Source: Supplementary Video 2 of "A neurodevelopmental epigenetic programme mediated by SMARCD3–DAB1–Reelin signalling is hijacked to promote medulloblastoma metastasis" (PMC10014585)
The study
The authors study SMARCD3 (BAF60C), a subunit of the SWI/SNF chromatin remodelling complex, in medulloblastoma, a childhood tumour of the cerebellum. They alter its level in human tumour cell lines and examine cell behaviour in culture, in brain slices and in mice.

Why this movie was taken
It is a high-magnification view taken from Supplementary Video 1, a scratch-wound assay in culture. MED8A cells (human group 3 medulloblastoma line) labelled with GFP (green, marks the cells) were grown to about 95% confluency and scratched with a pipette tip; confocal imaging began 3 h later. Left panel: SMARCD3 WT (control). Right panel: SMARCD3 KO (CRISPR-Cas9 knockout). One frame every 6 min; the printed clock runs from 0 to 492 min (the caption of Video 1 gives 498 min). No scale bar is given, and the scratch border is not marked in this crop.

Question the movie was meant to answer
How do individual cells with and without SMARCD3 behave after a scratch wound, and do the two panels differ?

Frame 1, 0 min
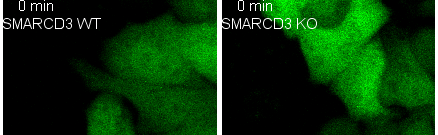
These MED8A medulloblastoma cells sit beside open, cell-free ground, probably the scratch, and have had about three hours to respond to losing their neighbours. In other cell types, a free edge relieves contact inhibition: Rac- and Cdc42-driven actin polymerisation pushes out a protrusion, new adhesions grip the substrate, and myosin pulls the cell body after it. SMARCD3 acts far upstream of that machinery. As a subunit of SWI/SNF, which uses ATP to reposition nucleosomes, it helps set which genes are accessible, so any effect of the stable knockout on motility should come through an altered expression programme, and the movie asks whether one appears.

At this moment both populations are still closely packed. In the WT group, one cell already reaches into the space with a thin, tapering process, suggesting it has begun to polarise, while its neighbours keep rounded, blunt margins. The KO cells abut one another along a fairly smooth, angular border with no comparable extension. A single frame cannot say whether that is a genotype difference or chance among a few cells. GFP fills the cell bodies, so its cell-to-cell variation probably reflects reporter expression and cell thickness, not SMARCD3 level; thin, dim lamellipodia could escape detection.

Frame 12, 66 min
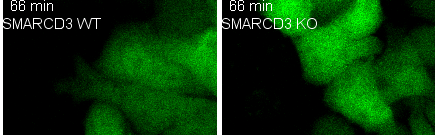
The leading WT cell is exploring the open ground by splitting its protrusion. Its single tapering process broadens and forks within about 24 min, and by 66 min the branch farther from the large neighbouring cell has reached beyond the original tip while the other persists. Forking like this usually reflects competing sites of actin assembly, with the branch that forms firmer adhesions tending to win. The cell has extended its front, but the bodies of its group have hardly moved, so this is protrusion more than migration.

The KO cells are active too, but they mostly rearrange among themselves. One edge cell gradually withdraws the corner wedged between its neighbours and becomes more compact, and a notch opens between it and the cell above, probably through actomyosin contraction with loosening of local contacts. Its free margin bulges slightly but forms no sustained process. Losing SMARCD3 therefore has not abolished shape change; what these few cells lack so far is persistent outward protrusion.

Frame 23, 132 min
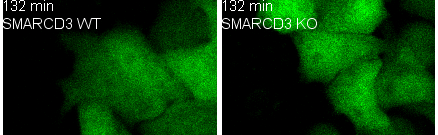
The WT front is converting its forked process into a broad, fan-like leading edge. The dim process widens over the first 24–30 min, the space between its branches fills in, and by 132 min a wide margin faces the open ground with a pointed corner at either end. The farthest tips are no further out than before, so the gain is in breadth, probably through lamellipodial actin assembly between adhesions that hold the corners. Meanwhile the rear loosens. A gap opens behind the front at about 90 min and the cell beneath rounds away from it, while a brighter neighbour stays close behind. The seam between the process and its large neighbour fades, but that neighbour keeps its own thick, nucleus-like centre, so the two probably overlap, with the dim front cell spreading beneath or alongside it.

The KO free margin stays almost fixed. The lower edge cell instead pushes a pointed corner inward between its neighbours from about 108 min, becoming waisted, so its remodelling remains directed into the group.

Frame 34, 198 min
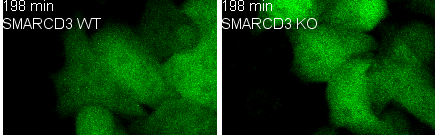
The WT front is now gaining ground by moving its adhesive corners forward in turn. The lower corner shoots outward by 156 min, then draws back by 168–174 min, but the concave margin between the corners fills in and bulges outward, so by 198 min the middle of the fan lies well beyond its 132 min position. Meanwhile the upper corner narrows and swings sideways along the group. This cycle of probing, retraction and infill probably reflects actin-driven protrusion with turnover of the tip adhesions. A gap reopens beneath the fan from 174 min and its trailing edge tapers, consistent with rear tension, yet the thick, bright body behind has advanced little.

The KO upper edge cell also bulges outward, but only modestly and mostly by 156 min; its rounded margin then stalls. The cell below loses its sharp inward corner, becoming blunter, while deeper neighbours stretch and open gaps. KO contacts therefore remain remodelable, and the contrast is still in sustained, dynamic leading-edge protrusion, judged from very few cells.

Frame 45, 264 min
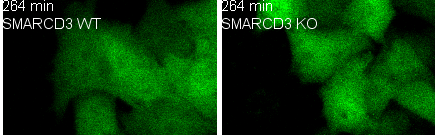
The WT front has largely paused its outward advance and is spreading sideways instead. The lower half of the margin facing open ground barely moves, the upper half only creeps forward, and the notch between the upper corner and the thick body fills in. From about 240 min the lower corner grows a pointed process along the flank of the cell beneath, which itself pushes up under the fan. The fan's tapered rear edge also draws up, leaving an arched gap, probably as myosin pulls on releasing adhesions. The brighter body still holds its place, and the dim neighbour closes the cleft behind it by about 228 min. The front is therefore spreading without carrying that body along.

The KO cells again remodel inward. Their shared junction partly closes by 228 min, then opens into a distinct gap by 252–264 min. The upper edge cell and the brighter cell above taper toward it, and the lower edge cell regrows the inward point it had lost, suggesting tension on remaining contacts. That lower cell compacts and shifts slightly outward, by about as much as the WT upper margin creeps. The contrast therefore lies in front breadth and activity rather than current advance.

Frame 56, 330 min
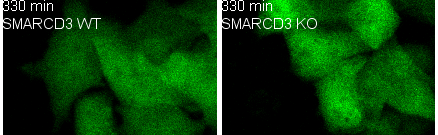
The WT front has resumed advancing, now by concentrating protrusion at one point. A new corner appears mid-margin by about 288 min and lengthens, fastest after 318 min, into a tapered process well beyond the earlier edge, probably sustained actin assembly with fresh tip adhesions. As the front narrows, a sharp seam develops between it and the brighter body, with a gap at its base by 330 min. They therefore look like two overlapping cells that are now separating, the dim one leading and the brighter one behind. Farther back, another bright cell shifts toward the front while gaps open behind it, suggesting followers are moving too.

The KO cells instead close ranks. Their junctional gap stays open until about 294 min, then shrinks to a thin seam by 330 min as the inner neighbour spreads and rounds against the lower edge cell. That edge cell bulges outward slightly, but no KO cell sends a process into open ground. The contrast in outward advance has returned, still in very few cells.

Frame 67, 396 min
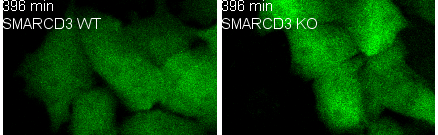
The WT front is turning its single pointed process into a broader leading edge. The process is still sharp at 342 min, then shortens and blunts by 348–360 min, while the margin beside it fills in. By 396 min a wide, irregular edge has come level with the old tip, probably as lamellipodial actin spreads between adhesions laid down during probing. The farthest reach is thus little changed, but most of the cell's front has caught up with it. The brighter cell behind now elongates toward the front. A cleft between them is clear at 342–360 min, then its upper part closes as this follower extends forward, while gaps define its rear. This strengthens the two-cell reading and suggests that follower movement accompanies front advance, though being pulled or pushed cannot be distinguished from crawling.

In the KO group, a dimmer cell behind the inner neighbour rises along the flank of the bright cell above, into space away from the open ground, mostly at 342–372 min. It then narrows to a thin strip by 384–396 min, while a still dimmer cell margin fills the space beyond it and the inner neighbour presses its own tip against the bright cell. KO cells can therefore protrude, but here they fill internal space; their free margin gains only slightly at the lower edge cell.

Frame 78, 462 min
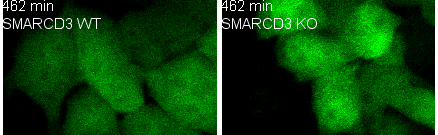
The WT front cell makes another quick advance and then consolidates it. Between 408 and 420 min its margin sharpens into a corner that reaches the edge of the view. The corner holds until about 438 min, then the margin around it fills out into a broad, rounded front, the same probe-then-spread cycle as before, probably renewed lamellipodial actin between fresh adhesions. A narrow tail still trails between the front cell and its neighbour beneath. The follower narrows and its rear separates from the cell behind, with a clear cleft by 462 min. This suggests weakening contact or rear contraction as it turns along the front cell.

The KO upper edge cell now also extends outward, mostly between 438 and 450 min, as a blunt lobe that persists to 462 min while its inner end stays tapered toward the shared junction. Its gain is comparable to the visible WT gain over this interval, although the WT corner meets the limit of the view, so WT advance is a minimum. These KO cells can push into open ground, and the contrast is in the frequency and breadth of protrusion, not its presence.

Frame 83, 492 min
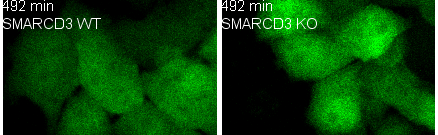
The WT group is consolidating its last advance: the front cell fills out the flanks of its broad margin while the cells behind close up. Its farthest edge lies at the limit of the view, so whether it gains more ground cannot be told. The follower becomes wider and less tapered, its gap with the cell beneath narrows, and the cleft at its rear shrinks to a small remnant by 492 min. The cell behind rounds and brightens at about 474 min as space opens along its far side, then regains contact with the follower. This probably reflects contraction and thickening followed by renewed spreading, though a focus shift could contribute.

The KO upper edge cell keeps its outward lobe but adds little. The lower edge cell changes from a block to a rounder shape, bulging modestly into open ground, while the bright inner cell extends a corner away from that space.

Both groups therefore remain motile. Over the whole movie the WT front probes and advances more often and more broadly, which fits SMARCD3 supporting sustained protrusion, but these few cells cannot establish it.

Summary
MED8A medulloblastoma cells beside open ground move by extending protrusions, gripping the substrate and drawing their bodies after them, probably through actin assembly, adhesion turnover and myosin contraction. SMARCD3, as a chromatin-remodelling subunit, would influence this machinery through gene expression.

The WT front cell begins as a thin process at 0 min, forks by 66 min and spreads into a fan by 132 min. It gains ground by 198 min, largely pauses and spreads sideways around 264 min, then sends out a pointed process between about 288 and 342 min. By 396 min the rest of the margin has caught up with that tip; another corner reaches the limit of the view by 420 min and fills out by 462 min. Behind it, a brighter follower elongates and its contacts open and reseal.

The KO cells reshape throughout, but mainly against one another: their shared junction opens by about 252–264 min and narrows between 294 and 330 min. Their free margin bulges slowly outward, with a blunt lobe at 438–450 min. By 492 min both groups have advanced, the WT front at least twice as far in picture units.

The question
The movie answers partly. One WT front cell repeatedly probes open ground with pointed processes and converts them into broad fronts, seen at 0, 132, 396 and 492 min. KO cells remain motile, but their edge keeps blunt margins and advances less, while much of their remodelling faces neighbours (132 and 264 min). The panels therefore differ in the frequency, breadth and persistence of outward protrusion, not in the ability to move. The WT pause around 264 min and the late KO lobe narrow the contrast, though the WT tip meets the limit of the view from 420 min, so its late advance is a minimum. In the wider view of the same assay (Video 1), the marked gap narrows by about 28% in WT and 6% in KO over the same 492 min, so the direction of the difference extends beyond these cells. With one crop and a few cells per genotype, possibly different magnifications, different starting shapes and gap widths, and no rescue, the movie cannot show that SMARCD3 loss causes it.

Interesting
First, the WT front advances in probe-then-spread cycles (about 288–396 and 408–462 min). In the first, the farthest reach changes little while the margin beside the tip catches up. Tip adhesions may anchor later lamellipodial spreading. I am fairly sure of the pattern, less of the mechanism; imaging labelled paxillin and F-actin, with Arp2/3 inhibition, would test it.

Second, the WT front cell seems to emerge from beneath or between neighbours: a thin process at 0 min becomes a distinct cell with a sharp seam by 330 min and a clear cleft at 342–360 min, and the follower elongates after it. This could be escape from crowding with mechanical coupling to followers. Confidence is moderate, because overlapping GFP hides the boundaries. Mosaic membrane labels, z-stacks and laser cutting of the contact would test it.

Third, KO protrusions often point toward neighbours or into internal space, as in the inward points at 132 and 264 min and a dim inner cell at 342–372 min. SMARCD3 loss might alter polarity or cell–cell adhesion. Confidence is low; protrusion angles across many cells, cadherin imaging and SMARCD3 re-expression would test it.

